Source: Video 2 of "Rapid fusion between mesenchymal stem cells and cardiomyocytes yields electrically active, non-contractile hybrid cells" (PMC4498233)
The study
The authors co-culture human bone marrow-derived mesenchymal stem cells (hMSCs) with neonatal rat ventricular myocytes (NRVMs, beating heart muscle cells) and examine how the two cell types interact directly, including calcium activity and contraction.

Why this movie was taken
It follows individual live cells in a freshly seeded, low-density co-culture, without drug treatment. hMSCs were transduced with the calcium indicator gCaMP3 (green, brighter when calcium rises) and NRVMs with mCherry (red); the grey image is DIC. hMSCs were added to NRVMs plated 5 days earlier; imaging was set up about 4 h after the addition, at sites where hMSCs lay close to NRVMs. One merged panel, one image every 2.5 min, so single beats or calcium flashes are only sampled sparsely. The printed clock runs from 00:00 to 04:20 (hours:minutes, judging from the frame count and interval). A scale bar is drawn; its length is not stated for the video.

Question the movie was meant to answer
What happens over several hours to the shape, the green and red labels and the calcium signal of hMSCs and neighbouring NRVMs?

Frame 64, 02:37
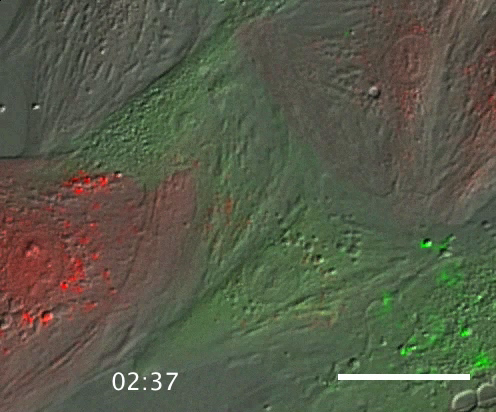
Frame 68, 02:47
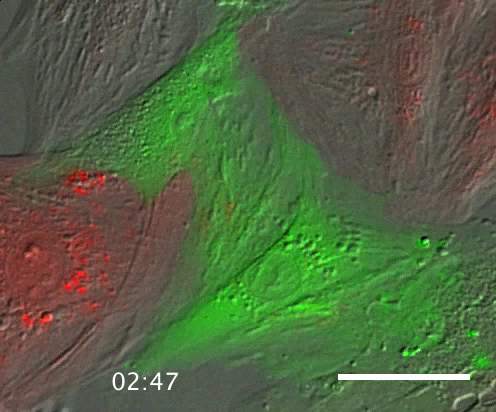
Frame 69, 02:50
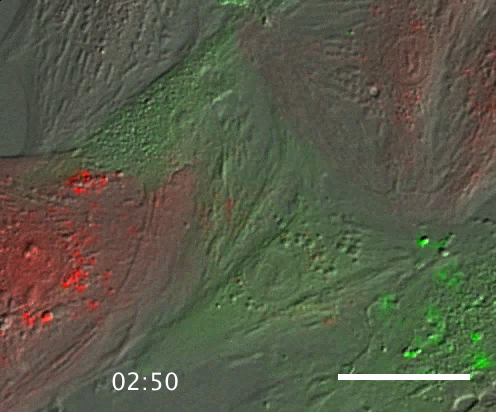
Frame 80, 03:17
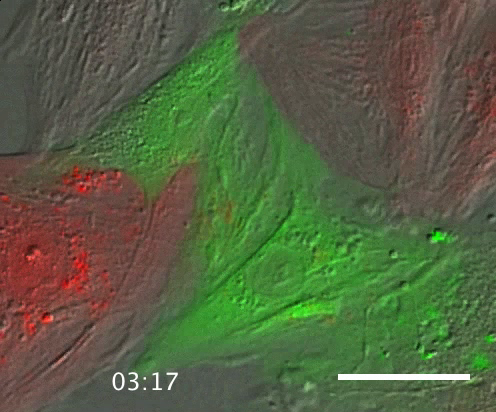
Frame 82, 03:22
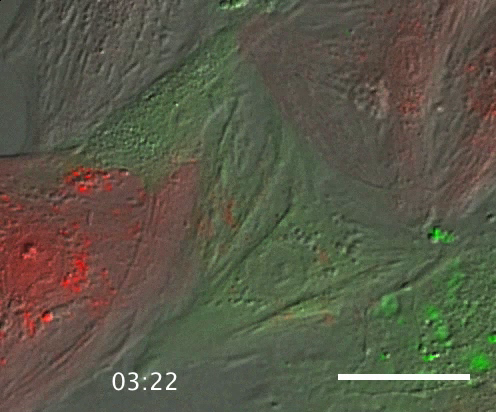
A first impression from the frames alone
Two separate hMSC territories join the calcium flares in the same sample. Seen: the flares at 01:35 and 01:50 stop sharply at the large hMSC's boundary and are weak in the granular former hMSC body; at 02:20 the body brightens only a little. At 02:47 both territories flare together, and both take part in later large flares such as 03:17, 04:02, 04:10 and 04:15. The notes treat these as two phenomena. Inference: one change may explain both, such as a larger calcium peak in the myocyte part, a switch from local release to whole-membrane excitation, or newly effective coupling. Catching a different phase of the beat could mimic this, but would have to do so consistently after 02:47.

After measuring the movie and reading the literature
Stem-cell regions abruptly join heart-cell calcium flashes
About two hours after a stem cell fused with a heart muscle cell, the stem-cell end and a second neighbouring stem cell both began to take a strong part in the muscle cell's large calcium flashes, within one 27-minute gap between large flashes and without the muscle part's flashes growing in absolute size.

A fresh hMSC-myocyte hybrid joins two very different cell territories. The reader saw calcium flares stay in the myocyte part for two hours and then, at 02:47, appear in the old granular hMSC body and in a second, large hMSC opposite.

Limits first. No large flare was caught between 02:20 and 02:47, so the two territories join in one 27-minute window, not provably one sample. Both medium late flares (03:42, 04:20) show the old confined pattern, so not every event is global afterwards. The tests that would name the cause (voltage, fast calcium, caffeine, nuclear labels) cannot be run on these movies.

What is seen is robust for the body. My first comparison used hand-picked flares, so I repeated it automatically on every usable frame. Of 21 large flares, all 13 early ones give the body at most 0.39 of the myocyte rise and all 8 late ones at least 0.70; the near part of the large hMSC goes from at most 0.37 to at least 0.50. The myocyte rise itself does not grow (53-102, then 52-77). The far lamella jumps in its median (0.07 to 0.40) but overlaps at the extremes and keeps ramping. Saturation, colour subtraction and ROI placement do not explain the body's step.

Peak size may contribute, since average dF/F is higher later, but flares matched in dF/F still differ about twofold in the body. Sampling phase can mimic the pattern, as fast Video 3 shows, yet would have to change consistently for all large flares.

Video 5, a second fusion, repeats the body's step: 0 of 20 flares before frame 79 reach a ratio of 0.4, 9 of 10 after do, with smaller myocyte flares. An ambiguous body brightening during label mixing there (f10) is not explained. The abrupt step thus holds in 2 of 2 fusions; joint entry of a second hMSC in 1 of 1.

The paper reports that flashing 'gradually' spread over 2-3 h to the entire hMSC part in these two videos and credits trafficked myocyte channels. It plots no regional trace, stops its figure at 1 h and leaves out the large hMSC. What remains new is the abruptness and the second hMSC.

A release-machinery threshold or a switch to whole-cell excitation would fit; both are inference, helped by the paper's hMSCs with voltage spikes but no calcium. Whether the large hMSC fused, coupled or was overlapped is open: DIC and mCherry show no clear second fusion.

Decisive test: second-scale calcium and voltage imaging of all three territories 1-3 h after fusion, with local caffeine and labelled hMSC nuclei.

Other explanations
1. Larger myocyte peak with a steep threshold: absolute rise is not larger and f45/f57 v f71/f80 are matched in dF/F; but average dF/F is higher late and medium late flares lie on the early curve, so it may contribute (0.2).
2. Sampling phase: can mimic; in Video 3 an outlying region/core ratio runs 0.10->0.57 in the rise and passes 1 in the decay. Medium early flares do scatter up to 0.78 (f38), perhaps decay phases. But 13 large flares low then 8 high, and 20 then 10 in Video 5, need a consistent phase change (0.07).
3. Purely gradual spread (the paper's wording): fits the far lamella's later ramp and the body's slow early rise; not the jump, nor Video 5 (0.15).
4. Fused-cell lamella over or under the large hMSC: the DIC edge persists and no clear fusion is seen; against, dF/F reaches 1.5-2.0 deep in that territory (0.3, this territory only).
5. Second hMSC fused or gap-junction coupled: the test needed is an mCherry or nuclear marker. mCherry rises barely above an unlabelled area: not supported, not excluded. Only 1.3% of mCherry-negative hMSCs flash in the paper, which favours fusion by inference; fused cells carry Cx43 (Fig 4D).
6. Display gain, saturation, scatter: not the main cause.

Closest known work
Nearest: PMC4498233 (source, opened): same cells; flashing reaches the entire hMSC part over 2-3 h, 'gradually'. Left as new: the measured abrupt step in 2 of 2 fusions, and in 1 of 1 cell a second hMSC joining in the same window.
PMC4959759 (opened, passages): computed fusion/coupling of hMSC and cardiomyocyte currents; no regional calcium or time course after fusion.
PMC3572044 (opened, passages): MSC-cardiomyocyte contact modes on biochips; no calcium recruitment in the passages returned.
PMC3369562 (opened; no match for calcium, Ca2+, time-lapse, beating): VSV-G-directed MSC-cardiomyocyte fusion.
PMC8693863 (abstract only): calcium/CaMKII in myotube fusion; a different question.
Eight searches gave no report of stepwise calcium recruitment in a fresh heterokaryon; they cover openly licensed titles and abstracts only.

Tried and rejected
Gain correction from dim controls gave unstable dF/F; replaced by same-state baselines. Hand-picked flares left out five large early ones (f10, f16, f46, f47 and one duplicate-state frame); the automatic rerun kept the step for body and near lamella but removed the complete separation for the far lamella, so the earlier p=1.6e-4 for far ROIs should not be relied on. Early lamella ratios at f32-38 are negative in a check because of display changes. A second fusion was sought in baseline green, mCherry and DIC around 02:20-02:47: none clear. Flare duty cycle showed no clean change.

